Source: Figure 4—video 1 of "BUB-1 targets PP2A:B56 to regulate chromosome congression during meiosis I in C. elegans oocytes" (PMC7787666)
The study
The authors film fertilised oocytes dissected from Caenorhabditis elegans to study the role and regulation of the phosphatase PP2A, including its B56 regulatory subunits PPTR-1 and PPTR-2, in female meiosis I.

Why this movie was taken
The kinase BUB-1 contains a candidate B56-binding motif (LxxIxE). The movie compares wild type (top row) with a BUB-1(L282A,V285A) mutant (bottom row), in which two residues of that motif are changed to alanine. Left: PPTR-1::GFP, grey. Middle: mCherry::histone, marking chromosomes, grey. Right: merge, PPTR-1 green and chromosomes magenta. Both rows have the same printed intensity scaling; the GFP channel is labelled despeckled. Spinning-disk confocal, maximum-intensity projections, registered. The printed clock runs from -60 to 280 s; zero is metaphase I, defined as the frame before chromosome separation is first detected. Scale bar 10 µm.

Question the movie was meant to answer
Where is PPTR-1 during meiosis I, and does its distribution or level differ between wild-type and BUB-1(L282A,V285A) oocytes?

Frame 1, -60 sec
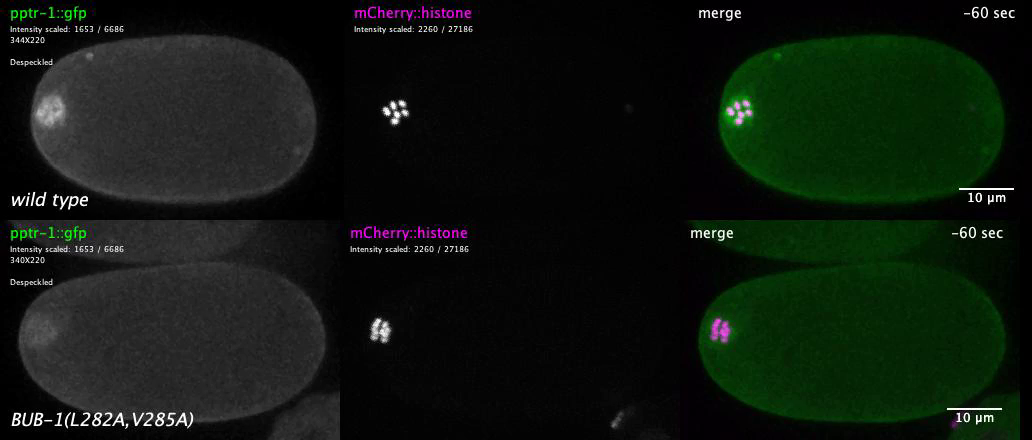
Each fertilised oocyte is about to separate its homologous chromosomes on a small spindle built without centrosomes, set close to the cortex where the first polar body will later form. The six C. elegans chromosome pairs are condensed as bivalents, each two homologs held together by a crossover. In this species BUB-1 is known to sit on the cup-shaped kinetochores that wrap each bivalent and in the ring complex between homologs. PP2A reverses kinase phosphorylation, and its B56 subunits, here PPTR-1, direct it to partners through LxxIxE motifs. The mutant tests whether BUB-1's motif brings PPTR-1 to the meiotic chromosomes.

At -60 s both oocytes hold intact bivalents. In wild type six separate bodies form a rosette, so the spindle is probably viewed tilted or near end-on; in the mutant they line up in two-lobed form, a more side-on view. Wild-type PPTR-1 is enriched around and on the chromosomes above a diffuse cytoplasmic pool, with a faint rim at the cortex. The mutant keeps the cytoplasmic pool but has only a weak haze at the spindle, without clear chromosomal foci. This suggests poorer recruitment, although the differing spindle orientations could change projected brightness, and this is one oocyte each.

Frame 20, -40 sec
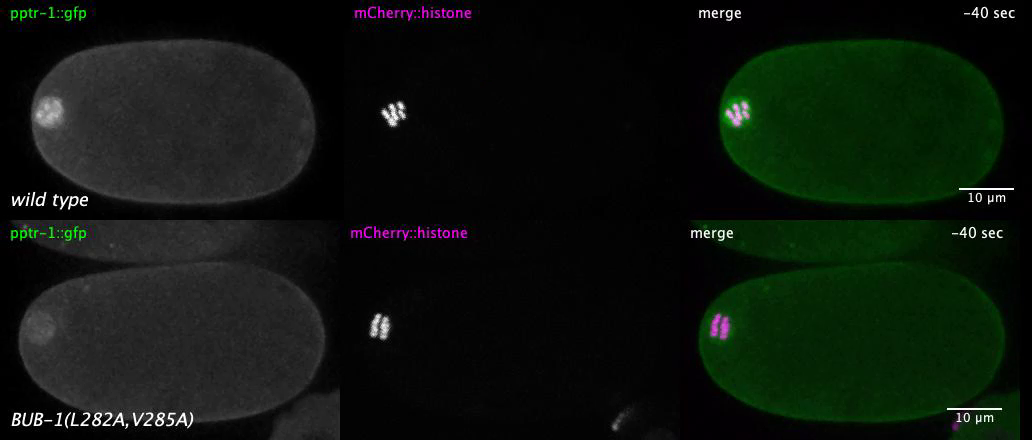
Both oocytes are still before anaphase: their bivalents stay intact while the spindles settle into position. In wild type the rosette has given way to elongated, partly two-lobed bodies lying obliquely, so the bivalents, and probably the whole spindle, have turned to a more side-on view. In C. elegans, the meiotic spindle is known to shorten and rotate toward the cortex before anaphase, which fits here, although the microtubules are unlabelled. In the mutant the homologs now form two tidier parallel rows facing the nearby cortex, so this oocyte can still align its bivalents.

Wild-type PPTR-1 has condensed into a rounder zone against the cortex, with bright patches among the chromosomes. Mutant PPTR-1 now fills a clearer disc around the chromosomes but remains dim and lacks those patches. Because the contrast persists as the wild-type view turns side-on, orientation explains it less well. BUB-1's motif probably supports chromosomal recruitment, while the faint spindle pool may depend on other partners.

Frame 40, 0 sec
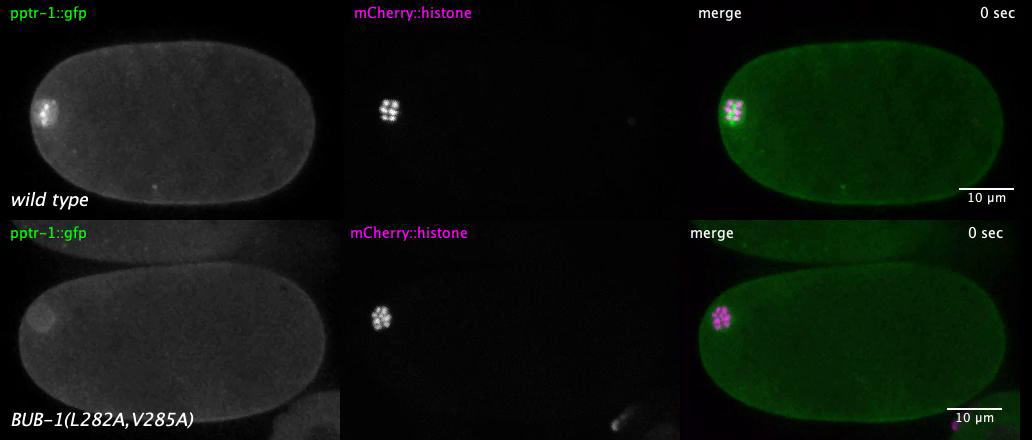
Both oocytes reach metaphase I, the last frame before separation is detected, so their homologs should still be joined. Wild-type bivalents turn and tighten from oblique, elongated bodies into a compact array of three rows, each with paired lobes. The mutant keeps its two parallel rows until -20 s, then at 0 s shows a rounder rosette, probably because its spindle has tilted toward end-on rather than lost alignment.

Wild-type PPTR-1 sharpens into bright, nearly joined foci that form a bar between the paired lobes. That place fits the region between homologs, where BUB-1 is known to reside, although kinetochores cannot be excluded in a projection. Concentrating PP2A there could oppose kinases such as Aurora B just before separation. The surrounding spindle haze keeps its brightness but fills a smaller zone, and the mutant's dim disc contracts too, which fits the spindle shortening known to precede anaphase. Mutant PPTR-1 forms no foci in either side-on or tilted views, further weakening the orientation explanation and supporting motif-dependent recruitment.

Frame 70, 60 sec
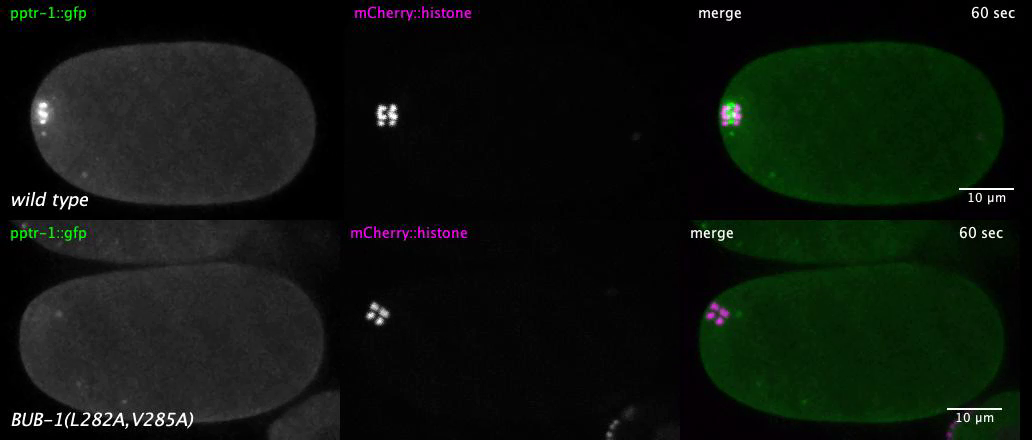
Both oocytes enter anaphase I, when separase is known to cut the cohesin joining homologs. Wild-type homologs part gradually into two rows, with a clear gap by 60 s. The mutant turns from its rosette through a compact triangular view to an oblique side-on one by 40 s, and by 60 s its chromosomes also form two separated groups. Early separation therefore does not require BUB-1's intact motif in this oocyte.

Wild-type PPTR-1 keeps brightening after metaphase and stays between the parting homologs as three nearly joined foci, so recruitment is strongest during early anaphase. This supports a midbivalent rather than an outer kinetochore position, probably on ring-complex material left behind as chromosomes leave. BUB-1 is known to peak between segregating chromosomes at the same stage (PMC6679583), and PP2A there is well placed to act on central-spindle proteins. The mutant gap shows no such foci, even in side view. The diffuse spindle pool fades by 40 to 60 s in both genotypes, so its loss accompanies anaphase onset and does not need the motif. A small punctum lies beside each spindle; its identity is unclear, but its presence in the mutant means it does not need the motif either.

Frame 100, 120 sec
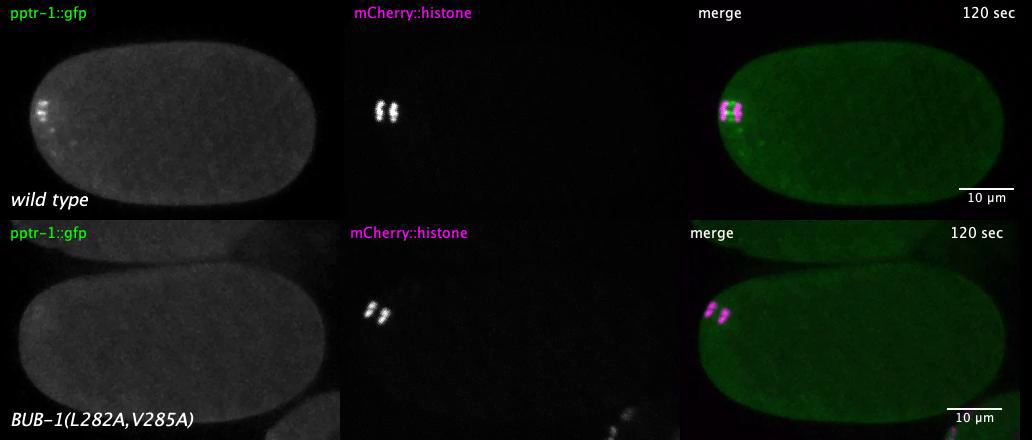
Both oocytes move on through anaphase I, and their separated homologs gather into two compact, parallel plates. The plates move only modestly further apart, and individual chromosomes become harder to resolve within each one. In C. elegans oocytes, microtubules assembling between the chromosome sets are known to help push them apart, though they are unlabelled here. The mutant keeps a similar pace, about 2.7 µm at 120 s against 2.5 µm in wild type, so segregation so far still does not visibly depend on BUB-1's motif.

Wild-type PPTR-1 remains between the plates. Its foci are still intense at 80 s, then shrink and weaken, leaving three short bars stretched along the separation axis by 120 s. In other work, the ring complexes stretch into rods between the homologs at this stage, with BUB-1 in their core (PMC6679583), so the bars are probably PPTR-1 on that material. Their fading suggests that PP2A:PPTR-1 leaves as it is remodelled, perhaps because BUB-1 is lost or its motif dephosphorylated. The cytoplasmic pool stays level, so general bleaching is unlikely to explain the loss. The mutant shows only faint patches near the spindle and no comparable foci, so its recruitment appears reduced rather than merely delayed.

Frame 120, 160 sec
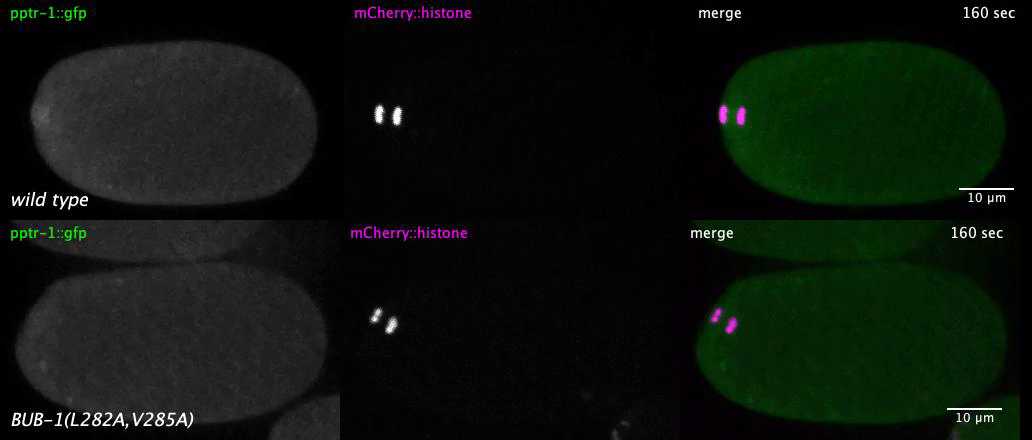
Both oocytes continue through anaphase, and their chromosome plates separate further at the same pace, reaching about 3.3 µm in each. The mutant therefore shows no slowing. Wild-type homologs pack into smooth bars. The mutant's two plates shift together about 2 µm inward between 140 and 160 s, and the outer one looks smaller and dimmer, perhaps through tilt or focus. The outer wild-type plate lies against a slightly protruding cortex, possibly the start of polar body formation, while the mutant's nearby cortex becomes more angular.

Wild-type PPTR-1 loses its foci quickly: faint bars persist between the plates at 140 s, and only a diffuse haze between and around them remains at 160 s. In other work, BUB-1 is also lost from between the homologs by about 3.5 µm separation (PMC6679583), so PPTR-1 probably leaves with its binding partner. The cytoplasmic pool persists, favouring release from the central spindle over bleaching or general degradation. Mutant PPTR-1 still forms no foci there. The genotypes therefore now look more alike, placing the motif-dependent difference mainly before and during early anaphase.

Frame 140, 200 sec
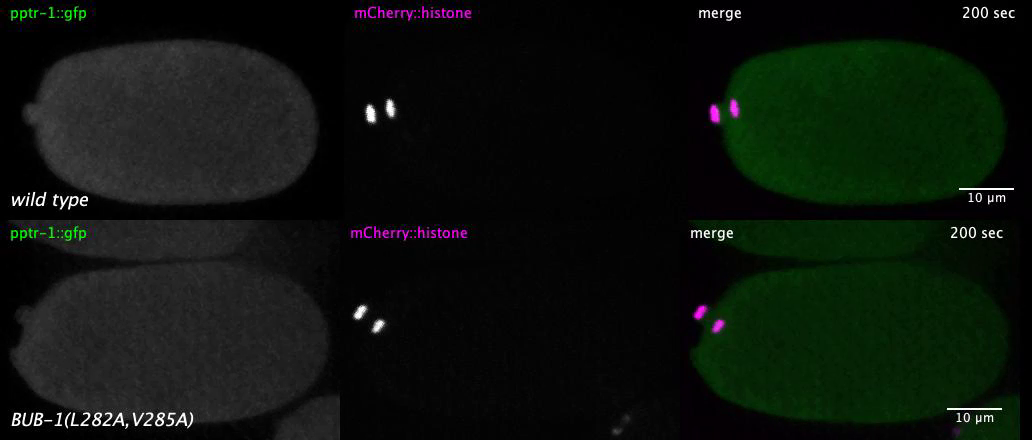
Both oocytes begin extruding the first polar body, which discards one set of homologs while leaving most of the cytoplasm to the egg. The wild-type cortex bulges by 180 s and becomes a rounded, necked bud holding the outer chromosome plate by 200 s, supporting the earlier reading of its protrusion. The mutant forms a fainter bud around its outer plate, beside a second cortical bulge. In C. elegans, an actomyosin ring is known to form over the spindle and cortex is pushed out through it; neither is labelled here.

Both plates shift outward, leaving the inner one near the bud's base. Spacing reaches about 3.7 µm in wild type and 4 µm in the mutant, whose outer plate is bright again, so its earlier dimness was probably tilt or focus. PPTR-1's wild-type haze disperses, leaving only a cytoplasm-like signal, without foci in either genotype. Motif-dependent PPTR-1 enrichment is therefore over before extrusion, and the mutant still reaches this step.

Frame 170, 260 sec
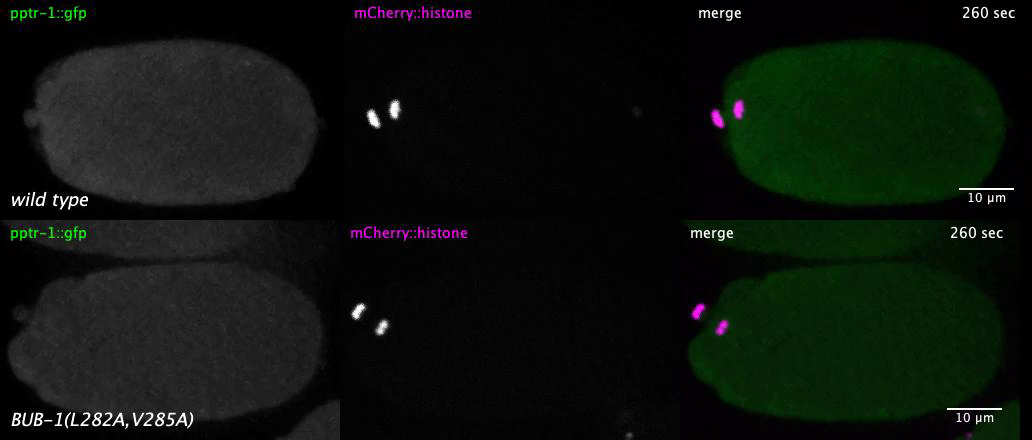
Both oocytes are in late anaphase, with the first polar body still forming around the outer chromosome set. Wild-type plates reach about 4.2 µm apart by 220 s and then hold, while the mutant's keep separating to about 5.3 µm, so BUB-1's motif is not needed for continued separation here. The mutant bud now looks almost detached and its neighbouring bulge swells and rounds up, while the cortex beside it becomes indented. Wild type gains only small protrusions, including at the opposite end. In C. elegans, actomyosin contraction across the cortex is known to accompany extrusion (PMC10569601), probably explaining these distortions. Without a membrane or ring marker, neither bud can be called sealed.

PPTR-1 remains cytoplasmic, without renewed bars between the plates in either genotype. One small wild-type punctum overlaps the inner plate at 220 s and lies beside the bud's base, off the plate, at 240 s, so it is probably one of the drifting cytoplasmic puncta rather than renewed recruitment. A faint histone spot near the wild-type end opposite the spindle, seen through early anaphase but lost from 120 to 200 s, is visible again from 220 s, probably sperm chromatin drifting back into focus.

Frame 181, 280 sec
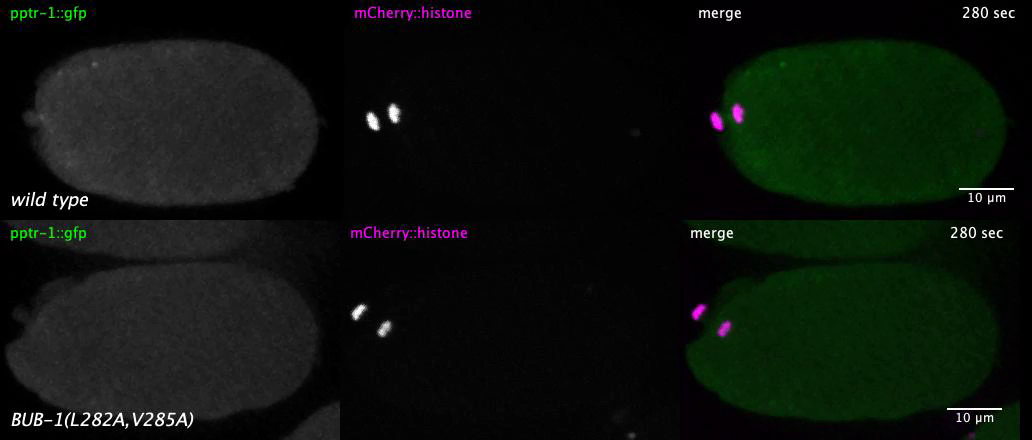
Both oocytes stay in late anaphase with the first polar body still forming. Wild-type plates hold at about 4.1 µm apart, suggesting separation has nearly stopped, while the mutant's inner plate shifts slightly deeper into the egg, to about 5.6 µm from the outer set. Neither bud can yet be called sealed. The mutant cortex keeps changing shape: the bulge beside the bud merges more smoothly with the cell body, a fainter swelling rises on the bud's other side, and the opposite end draws in slightly, probably through continuing actomyosin contraction.

PPTR-1 remains cytoplasmic in both, with no signal marking the plates. A few small puncta appear near the wild-type cortex. One sits at the bud's base, between the plates, but it is no brighter than those far from the chromosomes, so it is weak evidence for renewed recruitment. The faint wild-type histone spot moves about 4 µm while the cell outline stays still, fitting sperm chromatin carried by cytoplasmic streaming.

Overall, in this pair, BUB-1's motif supports PPTR-1's brief enrichment between homologs, while chromosome segregation proceeds without it.

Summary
Each oocyte halves its chromosome number on a small spindle at the cortex, discarding one homolog set in a polar body. PP2A counters kinases there, and its B56 subunit PPTR-1 places it. From -60 to 0 s, intact bivalents are arranged on the spindle while wild-type PPTR-1 gathers from a broad spindle zone into foci within the chromosome array. Homologs part by 60 s, and these foci brighten further and stay between them, so most of this PPTR-1 does not travel with the chromosomes. The foci weaken to short bars by 120 s and are gone by 160 to 200 s, while the cytoplasmic pool stays level, suggesting release as the midbivalent material is remodelled. In other work BUB-1 follows the same course, stretching into rods between homologs and vanishing by about 3.5 µm separation (PMC6679583). The mutant has a dim spindle disc that fades with anaphase, but no comparable foci. Both oocytes still separate two plates and push the outer one into a bud by 200 s. At 280 s neither bud can be called sealed.

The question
Wild-type PPTR-1 occupies the spindle and chromosomes at -60 s, concentrates between homologs at 0 s, peaks there in early anaphase, remains between the separating sets to 120 s, then becomes cytoplasmic. Mutant PPTR-1 lacks the bright foci at -60, 0, 60 and 120 s but keeps a weak spindle disc until early anaphase. By 200 s the distributions are similar. Level differs at the chromosomes: at 0 s the mutant's excess over cytoplasm is about a quarter of wild type's, although the cytoplasm is equally bright in both. Mutant cytoplasm becomes only slightly dimmer later, too little to explain the missing foci. The movie answers clearly for this pair, and partly overall: it shows one oocyte each, and without labelled BUB-1 the exact site is inferred.

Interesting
1. A motif-independent spindle pool: PPTR-1 fills a disc around mutant chromosomes at 0 s, and the disc is mostly lost by 60 s. Exclusion of organelles from the spindle is a likely cause, because an unrelated GFP tetramer also concentrates in C. elegans meiotic spindles until metaphase I and disperses at anaphase, when the surrounding sheets of endoplasmic reticulum become tubular (PMC11042349). Other LxxIxE partners remain possible. The disc is clear; its cause is not shown here. Compare a PPTR-1 mutant unable to bind LxxIxE motifs with an endoplasmic reticulum marker.

2. A cortical PPTR-1 rim: at the wild-type end opposite the spindle it is about 1.2 times the nearby cytoplasm until 20 s, then fades to none by 180 s; the mutant's fainter rim also declines. The fall starts before the cortex deforms and the cytoplasm stays level, so PP2A might leave the cortex before contraction, though bleaching of a slowly exchanging pool could mimic this. Confidence is moderate for the fading and low for the cause. Compare rim intensity with a membrane marker and an unrelated cortical protein.

3. Plate spacing: the mutant's reaches about 5.6 µm at 280 s, against 4.1 µm in wild type, with a larger cortical bulge. The motif might restrain late elongation or cortical contraction, but tilt and variation between oocytes are more likely: in another pair from this study, labelled for PAA-1, the mutant plates separated more slowly than wild type. Confidence is low. Measure three-dimensional spacing with tubulin and myosin markers in many oocytes.

